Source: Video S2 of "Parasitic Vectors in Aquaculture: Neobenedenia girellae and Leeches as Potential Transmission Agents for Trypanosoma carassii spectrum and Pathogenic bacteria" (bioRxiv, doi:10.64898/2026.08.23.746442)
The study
The authors survey disease outbreaks in marine fish farms in southeast China, collect skin parasites (the monogenean flatworm Neobenedenia girellae and fish leeches), and ask whether these could carry a blood parasite of fish, Trypanosoma carassii spectrum, and bacteria between fish.

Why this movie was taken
It belongs to an in vitro feeding assay. Adult N. girellae were detached from infected host fish, placed in a drop of sterile seawater on a slide, and given 10 µL of fish blood containing about 10^8 trypanosomes per mL. This movie looks at a worm about one hour after feeding, at higher magnification than the companion low-magnification feeding video. It is a single transmitted-light view with no mention of a stain or fluorescent marker; colours are those of the specimen and lighting. Scale bar 20 µm. The frame interval, playback speed and exact microscope for this clip are not stated, and no structures are labelled. The black side strips are image borders.

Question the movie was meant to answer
What can be seen inside the worm about an hour after the blood was offered, are any trypanosomes visible, and if so what state are they in?

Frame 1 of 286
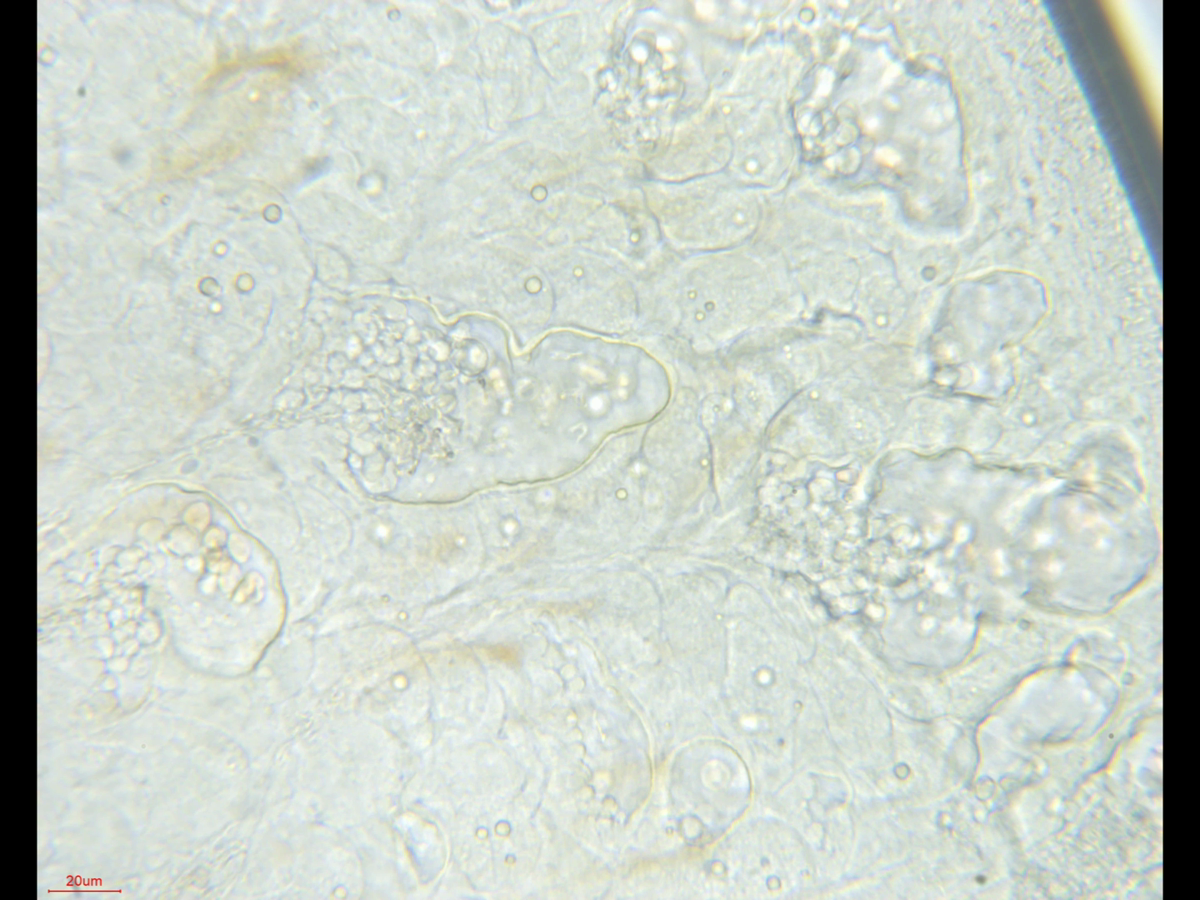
Inside the flattened worm, a set of thin-walled sacs, the largest about 100 µm long, lies in translucent parenchyma beneath a finely granular body margin. I read these sacs as probable blind branches of the gut, because each holds clear fluid beside a heap of round globules. Vitelline follicles, gland reservoirs or other fluid spaces remain possible, since nothing is labelled and this view has only refractive contrast. In capsalid monogeneans generally, a muscular pharynx draws in host epidermis, mucus and sometimes blood, and branching caeca then digest the meal, largely within cells lining the gut.

The assay asks whether trypanosomes swallowed with fish blood persist here an hour later. *T. carassii* is a slender, flagellated cell with a body about 23 µm long (PMC6759355). One candidate is already in view: a thin, hook-shaped body, about 1 µm wide and 10 µm along its curve, lies in the clear fluid of the central sac near its lower wall. One still cannot say whether it is alive, so bending will be the test.

The sac walls look continuous. Most globules are about 4–6 µm across and lack the oval, nucleated form of intact fish red cells; they may be digestive vesicles, lipid or altered blood. The brownish patches could be pigment or digested haemoglobin.

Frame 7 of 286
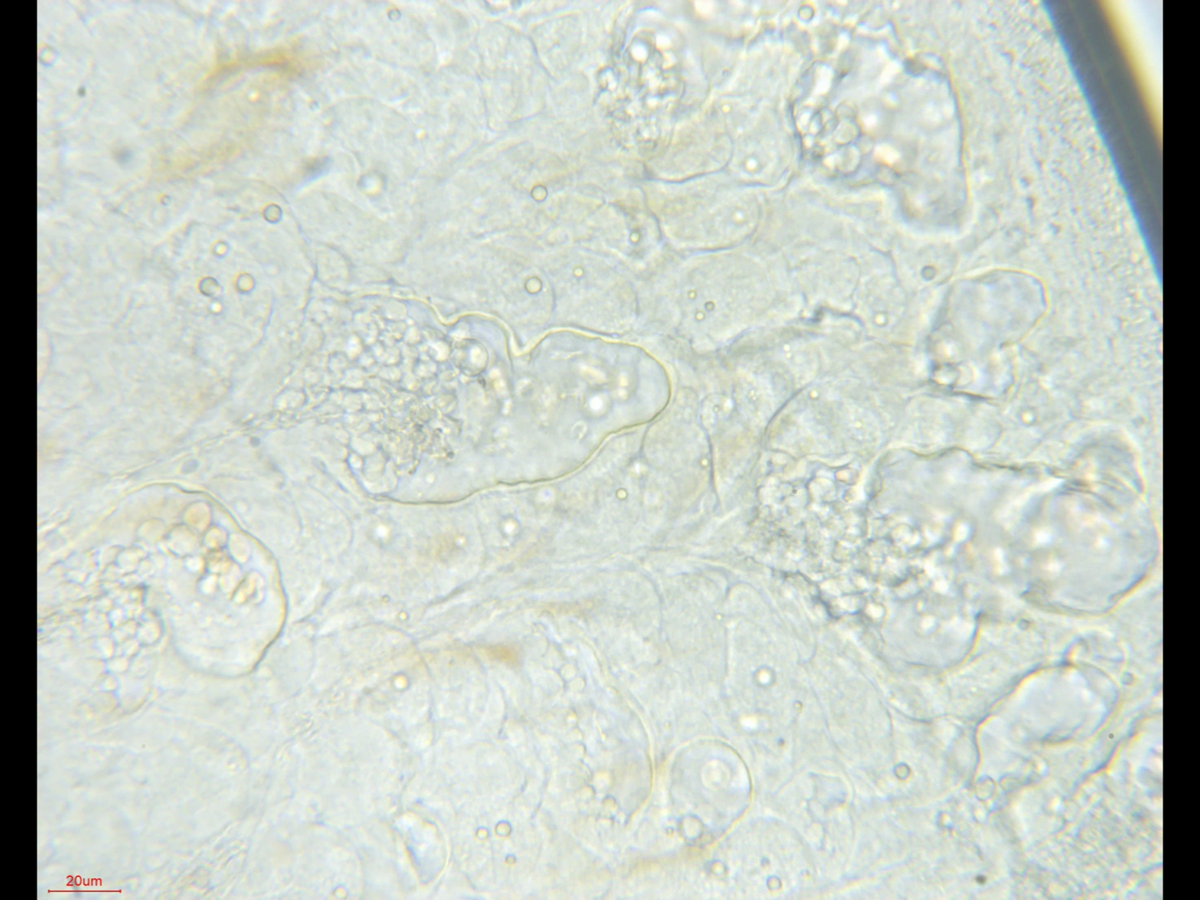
The slender body in the central sac has changed shape while the worm around it has barely moved. Its open hook has tightened almost into a ring, in the same spot near the lower wall, whereas the globules and short bright bodies beside it look the same. A rigid fragment could appear to change by turning, so one change is only a first hint of a cell that bends itself. In fish blood generally, live trypanosomes curl and uncurl repeatedly, often without going anywhere.

The worm's own tissue is nearly still. The sac walls keep their folds, the globules hold their places, and the marginal sacs shift by no more than about half a micrometre, so no contraction or flow of the contents is clear. These frames show only two distinct moments, so the stillness says little about how active the worm or its gut is.

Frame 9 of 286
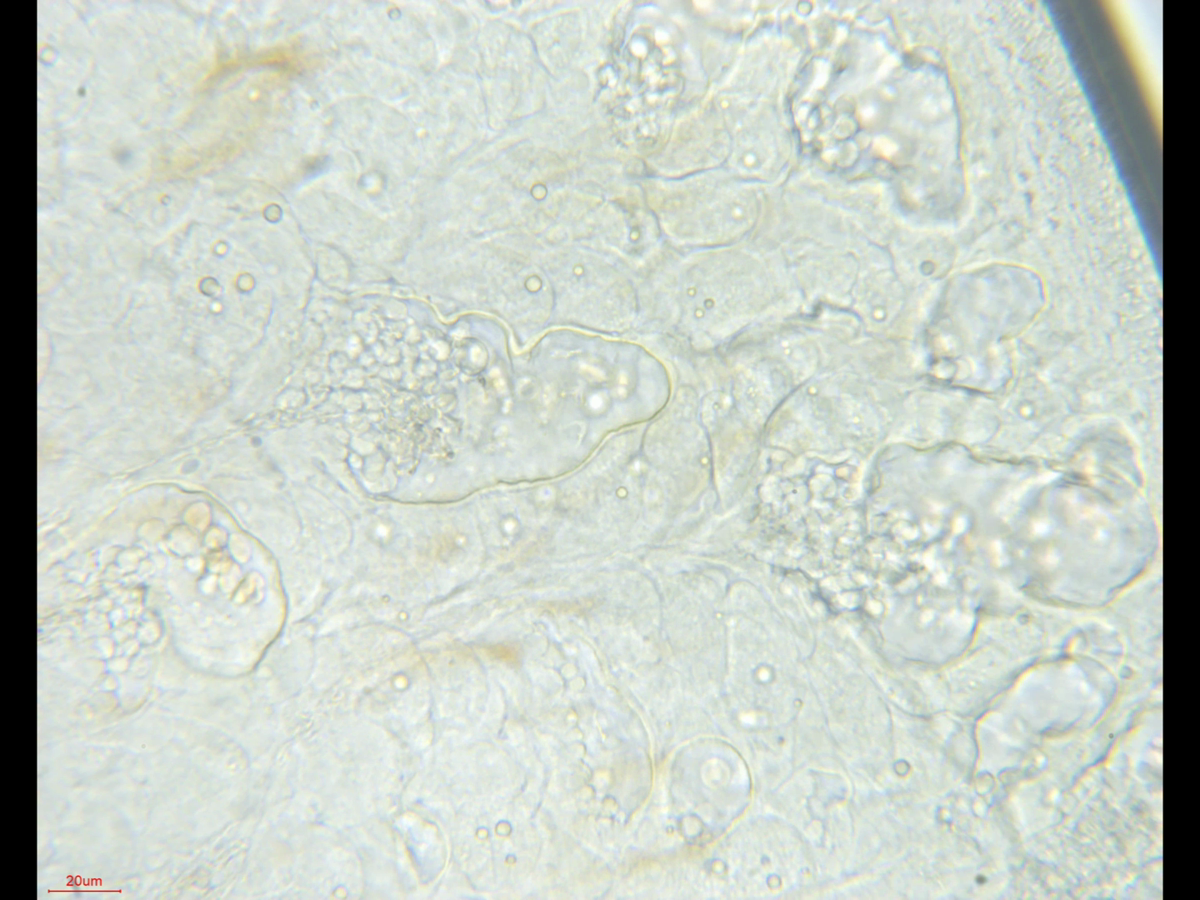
The tissue near the body margin has now shifted, while the deeper tissue has nearly stayed put. The marginal sacs slide together by roughly 2 µm, mostly along the body edge, but the large central sac moves about half a micrometre or less and the one deeper in the body keeps its position. A drift of the whole slide would have moved everything equally, so the parenchyma is being locally sheared. A contraction of the body-wall muscle, which in monogeneans lies just beneath the tegument, could do this. Passive relaxation of a flattened worm or fluid flow around it could do so too, and a single step cannot separate them.

In the central sac, the slender body has uncurled from its tight loop into a wider arc, about 12 µm along its length in this plane. The sac wall beside it hardly moved and the neighbouring bodies kept their shapes, so the worm's movement does not explain this. Tightening and then reopening of one thin body suggests that it bends itself, as a live trypanosome would.

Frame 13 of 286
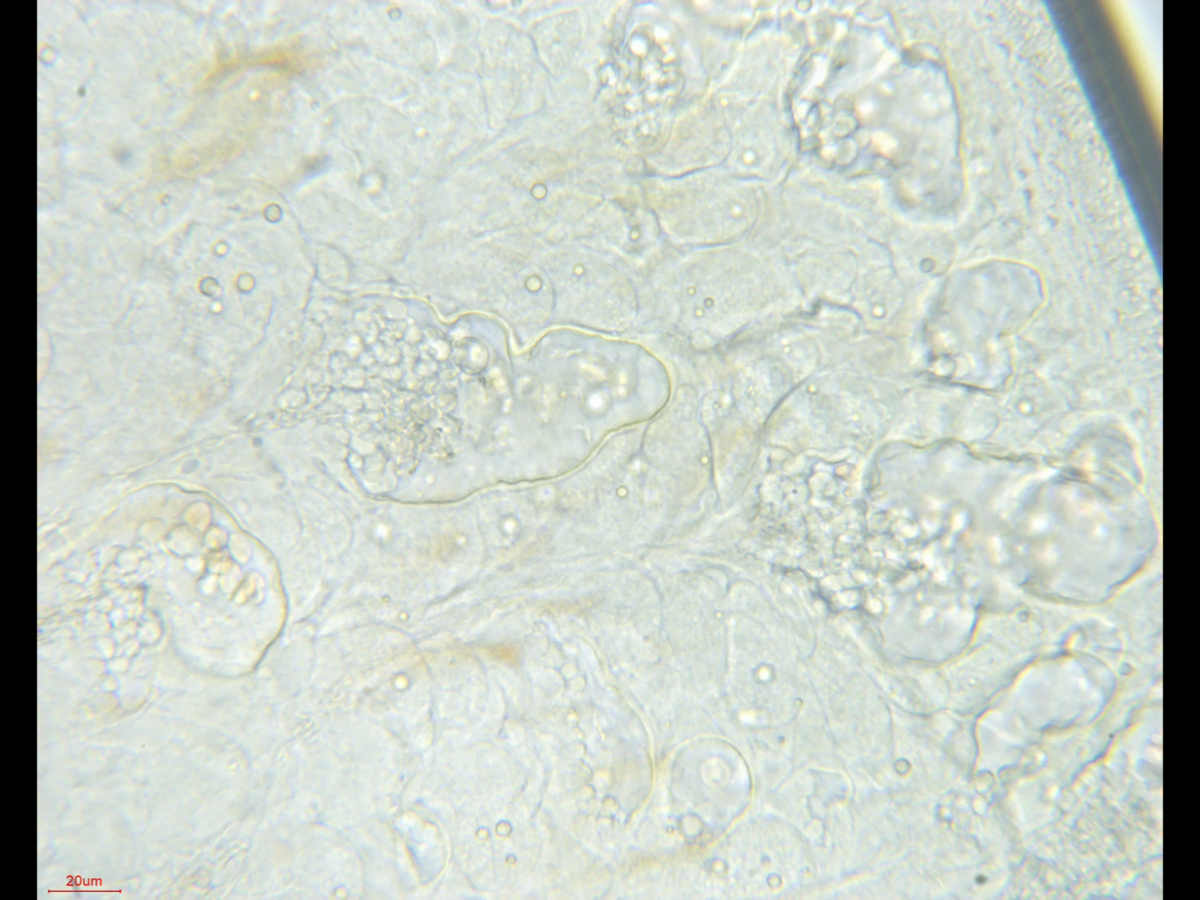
The tissue beneath the body margin is still moving slightly while the deeper worm stays still. The marginal sacs slip about another 1 µm in the same direction, mainly along the body edge, while the large central sac and the inner curved one hold their positions. This supports local deformation of the worm rather than drift of the whole preparation. Weak activity of the body-wall muscle could be responsible, but so could slow mechanical settling of a flattened worm.

The slender body in the central sac has bent again, from a smooth arc into a sharper, nearly right-angled crook. The short bright bodies next to it do not change. Its bends therefore come from the body itself or from turning in the fluid, not from movement of the sac. It stays near the lower wall without swimming off. Tumbling in place is the commonest behaviour of *T. carassii* in fresh fish blood (PMC6759355), so the lack of travel does not argue against a living parasite.

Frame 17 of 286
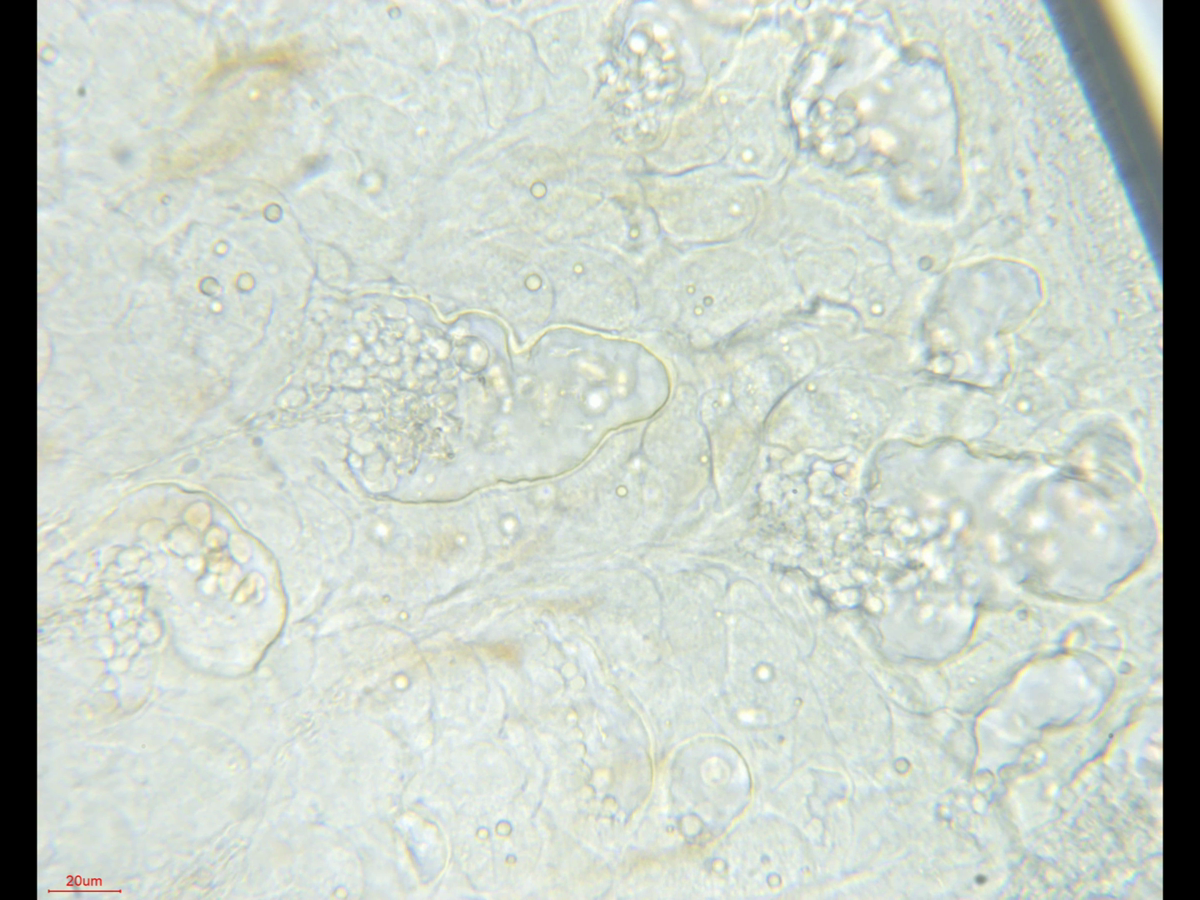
The worm's margin has slowed. The marginal sacs and the parenchyma around them shift by only about 0.6 µm, and the deeper sacs stay in place. The slip along the body edge is therefore decaying rather than continuing as a steady drift. A weak muscle contraction that is ending would fit, but so would a flattened worm settling.

The slender body in the central sac now appears as a short, straight streak with one bright end. It has either straightened and tipped partly out of the focal plane or turned so that part of it points along the line of sight; a thin cell seen obliquely looks shorter and brighter at one end. The larger round globule and the short bright bodies near it hold both shape and position. They may rest on the wall or lie in thick contents, and they give no reason to be called trypanosomes. The bending body is the one object here behaving as a motile cell.

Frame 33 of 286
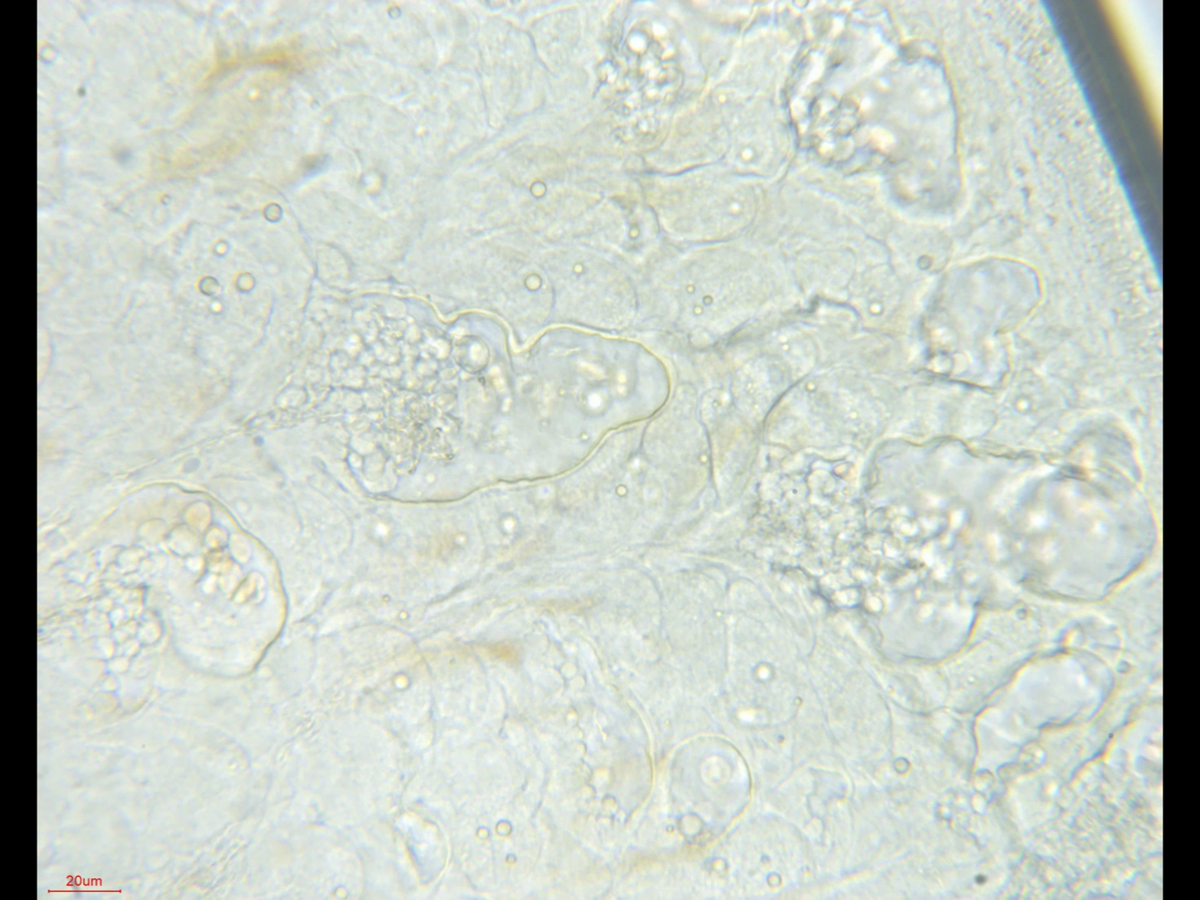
The slender body in the central sac keeps turning and bending over these sixteen frames, while the worm around it rests. It kinks into two segments, shifts a few micrometres along the lower wall, and ends as a bright dot trailing a faint thin line. A dot with a tail is what a slender cell would show when most of its body points along the viewing direction. Its movement stays within about one body length.

The marginal sacs, the parenchyma around them and the deeper sacs hold their places and folds to within about 0.4 µm, so the earlier slip along the body edge has neither clearly resumed nor reversed. A brief twitch or passive settling both remain possible.

The globules mostly keep their neighbours, so there is no visible bulk mixing. Because the short bright bodies beside the moving one also stay unchanged, ordinary jostling of particles in the fluid is a poor explanation for its repeated change of shape. A living flagellated cell, most probably a trypanosome from the blood, fits better.

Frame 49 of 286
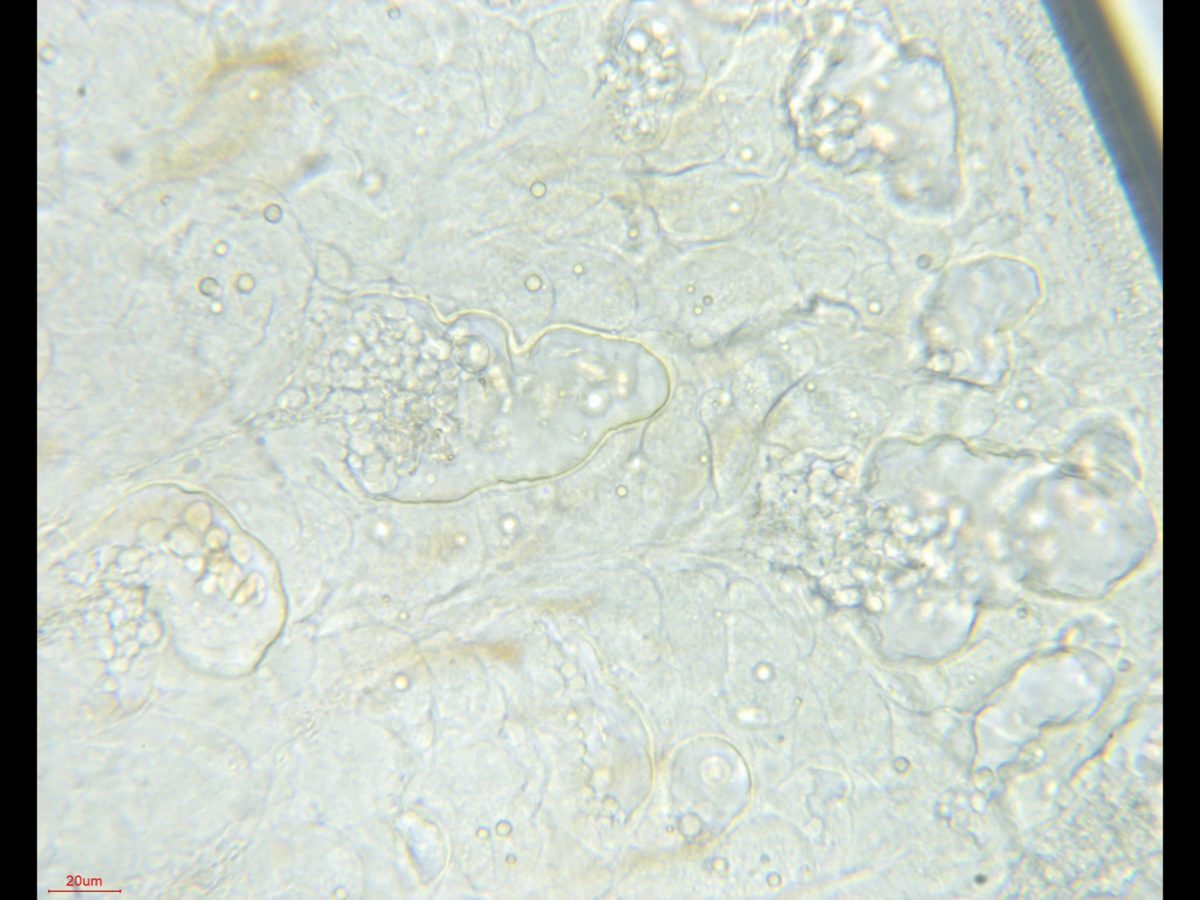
The slender body swings back into view as a bent cell while the worm stays at rest. From a bright dot it opens into a U with two unequal arms, then fades partly out of focus, all within a few micrometres of its earlier place in the central sac. One body that repeatedly curls, opens and tips supports a living trypanosome more strongly than any single shape does. It is no closer to leaving this spot.

A second small body now shows at the free edge of the globule heap in the large marginal sac, where a dark and bright curl a few micrometres across appears and changes over these frames. It may be another cell partly hidden among the globules, but too little of it is visible to identify it.

The sacs keep their positions and folds, with at most about 0.4 µm of further slip along the body edge. The globules otherwise keep their packing, so no emptying or lysis is visible, although digestion inside gut-lining cells could continue without moving anything at this scale.

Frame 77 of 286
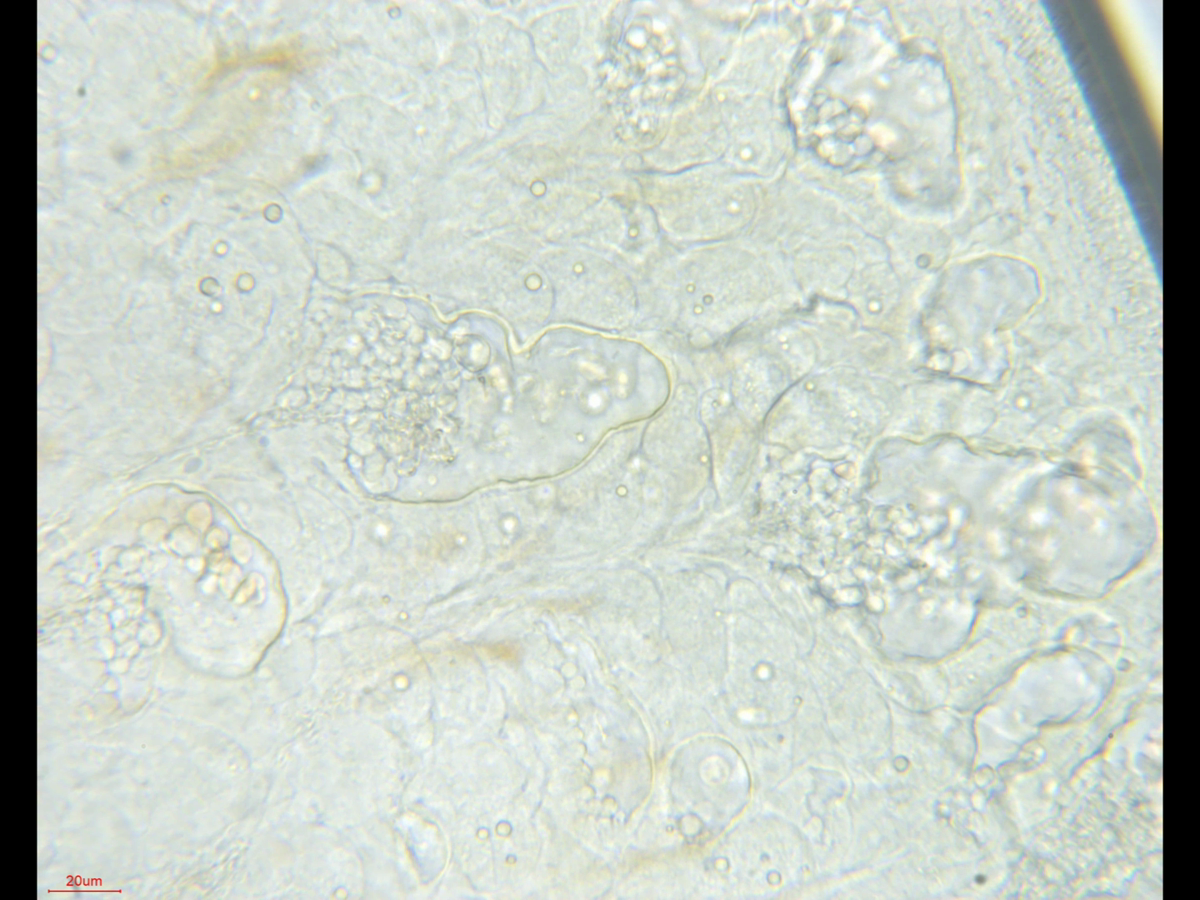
The slender body in the central sac shortens to a small bar and then to a bright dot, which it remains for several views. A cell of constant length can look this small only if it points along the line of sight or coils tightly, so it has probably turned end-on; the neighbouring round globule stays sharp, which argues against a general change of focus. At this stage alone it would pass for a granule, which shows how easily such cells are missed in single frames.

The worm itself is nearly still. The sacs near the body margin shift along the edge by at most about half a micrometre, and the deeper sacs do not move. The globules at the base of a third marginal sac do change places, however, so contents there are being rearranged while the walls stay put. Slow inflow or squeezing from outside the field could do this. At the heap of the large marginal sac, small dark and bright spots keep flickering along the free edge, perhaps from a second partly hidden cell.

